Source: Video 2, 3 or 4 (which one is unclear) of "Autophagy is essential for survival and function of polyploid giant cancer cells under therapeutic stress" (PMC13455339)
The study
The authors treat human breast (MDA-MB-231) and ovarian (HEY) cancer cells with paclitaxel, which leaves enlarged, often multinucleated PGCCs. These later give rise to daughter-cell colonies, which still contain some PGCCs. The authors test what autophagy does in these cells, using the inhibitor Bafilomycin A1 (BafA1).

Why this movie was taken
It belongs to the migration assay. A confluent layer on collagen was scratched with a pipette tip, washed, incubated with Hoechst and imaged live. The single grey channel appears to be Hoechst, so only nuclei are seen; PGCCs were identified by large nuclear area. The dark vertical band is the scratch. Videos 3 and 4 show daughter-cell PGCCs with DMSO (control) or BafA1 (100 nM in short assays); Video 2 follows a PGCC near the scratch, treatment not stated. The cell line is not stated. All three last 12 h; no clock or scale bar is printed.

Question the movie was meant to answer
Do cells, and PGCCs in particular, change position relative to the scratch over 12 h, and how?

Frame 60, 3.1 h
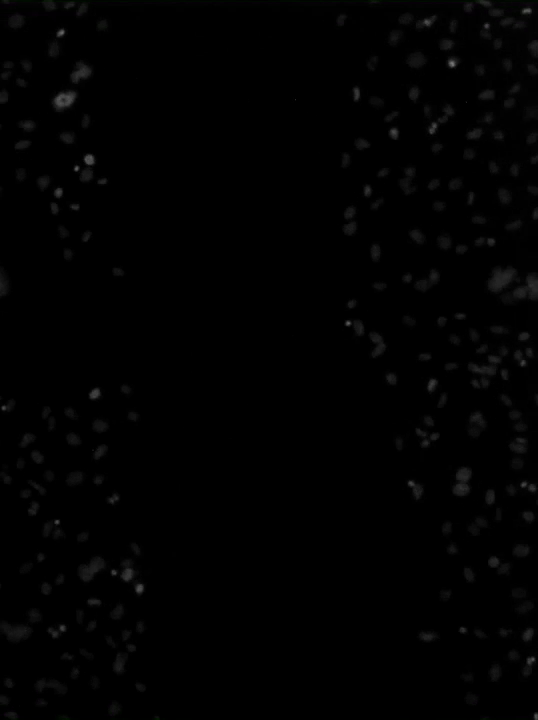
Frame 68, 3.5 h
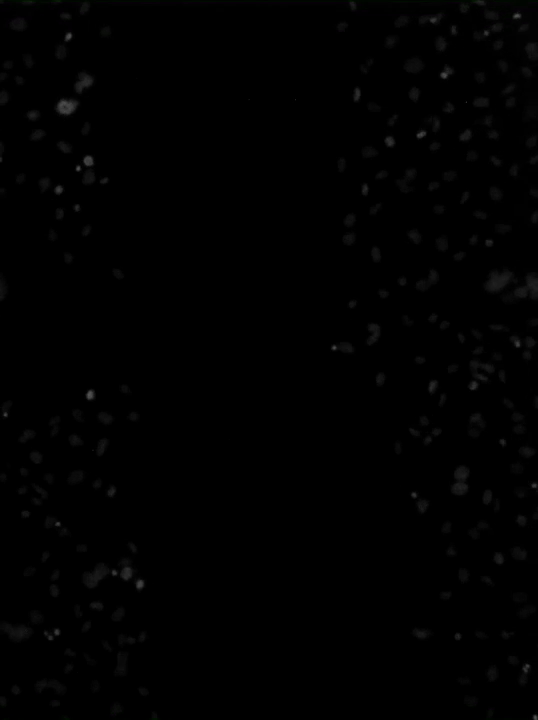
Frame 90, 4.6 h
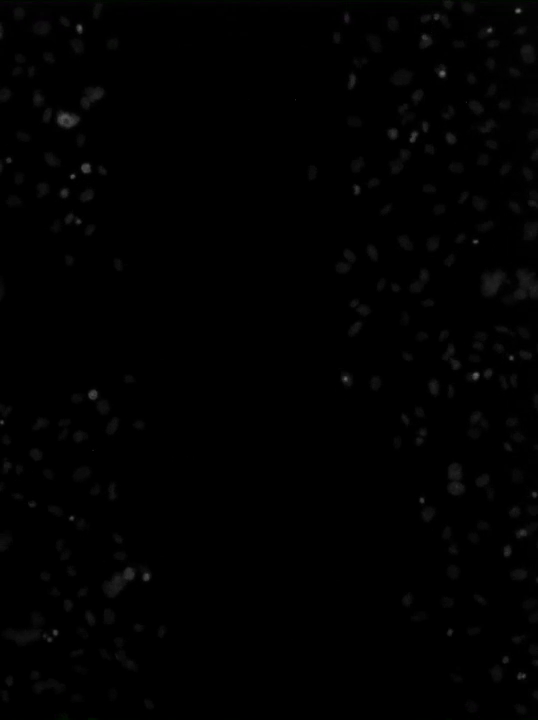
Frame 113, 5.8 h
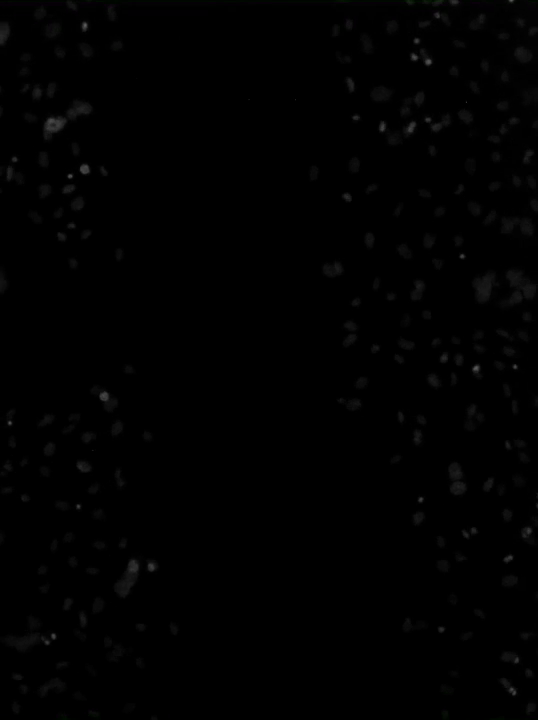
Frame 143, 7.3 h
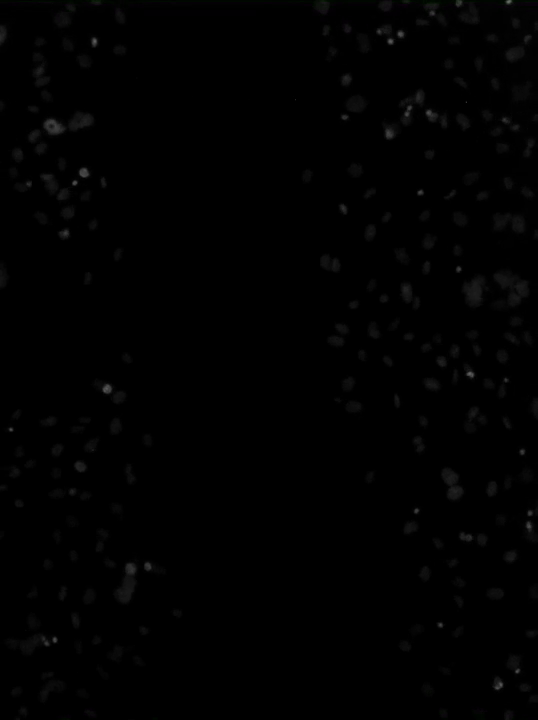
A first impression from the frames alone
Doughnut nucleus and its large companion turn together as one body. Seen: from about 4 h to 12 h the companion swings clockwise around the doughnut, from diagonally above it on the wound side to slightly below it. This is roughly 60 to 75 degrees by eye, at nearly constant or slightly shrinking spacing. New relative to the notes: the doughnut's own long axis also turns the same way, from roughly across the wound to along it. The companion meanwhile becomes a bent, multi-lobed arch. Co-rotation is what two nuclei in one cytoplasm, or two tightly coupled cells, would do if a shared cytoskeletal array turned. Known: nuclei in cultured cells can be rotated by dynein and microtubules or by actin flow. Inference: this may be one PGCC with a toroidal and a lobed nucleus on a common, perhaps clustered, centrosome array. Two independent neighbours need not rotate in step.

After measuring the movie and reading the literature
Paired nuclei swing together but turn separately
In one pair of nuclei, a ring-shaped nucleus and its lobed partner stay a nearly fixed distance apart while one swings around the other, but each turns on its own schedule, so they look linked but do not turn as one rigid body.

Which nuclei in a Hoechst movie share a cytoplasm cannot be seen, and that is the main limit here: no membrane, centrosome or microtubule label exists, so the proposed one cell and shared array are untested. What can be tested is whether the two nuclei turn as one body, and they do not.

The swing is real. Both nuclei were outlined in all 32 unique images. The companion moves clockwise round the doughnut by 114 deg in 12 h, 80 deg of it after f60, at a spacing of 28.7 +/- 2.1 px. Stage drift is negligible. The doughnut turns too, by 86-110 deg.

A rigid body needs three equal rotations at the same time. The orbit is steady (33, 35, 26, 20 deg in four windows). The doughnut stays put, then turns 82 deg in about 3.5 h, then stops. The companion ends 16 deg from its f60 orientation while carried through 80 deg. Imposed rotations were recovered, so the method was not blind, though the companion changes shape and one direct match (48 deg, r 0.76) is ambiguous. Increments of bearing and doughnut angle do not correlate significantly (r 0.27, p 0.22), a weak test by itself.

The nuclei nevertheless seem linked. With a matched control, their velocity correlation of 0.79 is reached by 0 of 97 similarly spaced pairs in this movie and 0 of 22 in supplement-7. Against this, in the last 4.6 h the correlation falls to 0.60, which 17 of 366 pairs reach. A link is therefore supported for this one pair, mainly up to f143. One cell or two cannot be decided; the twofold brightness difference leans to two cells or a condensed nucleus, while fixed images show that unlike nuclei can share a giant cell.

Other large nuclei give a mixed picture. A lobed nucleus in supplement-7 turned 99 deg clockwise with image-to-image r of 0.95-0.99, and a doublet in this movie turned 45-70 deg the other way. Two others turned 24 deg and about 0. So 2 of 4 turned clearly, too few for any rule.

The paper scores wound area and PGCC counts, not nuclear rotation. Rotating nuclei in carcinoma cells (PMC12387757) and toroidal nuclei (PMC10822581) are known. What remains new is a single pair with uncoupled turning; its cause is open.

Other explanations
(1) Two adherent or sister cells orbiting as a doublet: explains orbit and spacing as well, and the brightness difference better. Needs a membrane label. 30%.
(2) Doughnut as a condensed, engulfed or dying nucleus in or against a neighbour: brightness fits, and Fig. 6C shows a TUNEL-positive bright body beside dim nuclei in one giant cell. Against: outline area about 200-230 px and the hole stay stable 12 h. 10%.
(3) Unlinked neighbours carried by crowd flow: 8 of 97 pairs turn as far, but 0 of 97 combine it with such spacing and 0 of 97 match the velocity correlation. Controls are small nuclei, so slow giant nuclei may be under-represented. 10%.
(4) Rigid single-body rotation: contradicted by the time courses and the little-turned companion. 8%, overlapping with the one-cell case.
(5) Drift, focus, repeated frames: excluded for the orbit.

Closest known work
PMC12387757 (opened), nearest: nuclei of single Caco-2 carcinoma cells rotate clockwise at about 50 deg/h for >8 h with cytoplasmic circulation, actomyosin-dependent. Same: nuclear turning in a cultured carcinoma cell. Left as new: two linked nuclei, with a burst of 82 deg in 3.5 h in one while the other hardly turns (1 pair).
PMC6237597 (opened at passages): rotational nuclear motion and ring/torus-shaped genomes in Caco-2; hypothesis paper, differentiating epithelium, no PGCC pair.
PMC10822581 (opened): toroidal nuclei as a chromosomal-instability marker in 80% of screened cell lines; no motion.
PMC9957731 (opened at passages): long-term imaging of PGCC nuclei; the passages returned did not describe rotation.
PMC9943890, PMC4686989 (not opened): collective epithelial rotation, related only by kind.

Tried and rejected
Level correlation of angles (0.91) rejected: two monotone traces always correlate; circular shifts of increments reach r 0.43. The first velocity control used pixel-rounded peaks and no neighbour within 50 px; replaced by a check, which also showed weak late coupling. Companion masks touch the doughnut at f120-135, so windows are used rather than single steps. Other large clusters, same registration: supplement-7 rosette +99 deg; right doublet -45 (its axis says -70); big ring -24 over f150-233; lower-left lobed nucleus +3. A fifth (supplement-7, lower left) was lost by the tracker (min r 0.08) and is discarded. So only 2 of 4 turned 45 deg or more; my earlier wording that cluster turning is common is withdrawn. Searches on dynein-driven nuclear rotation and syncytia gave no direct precedent; the search is limited to open papers.

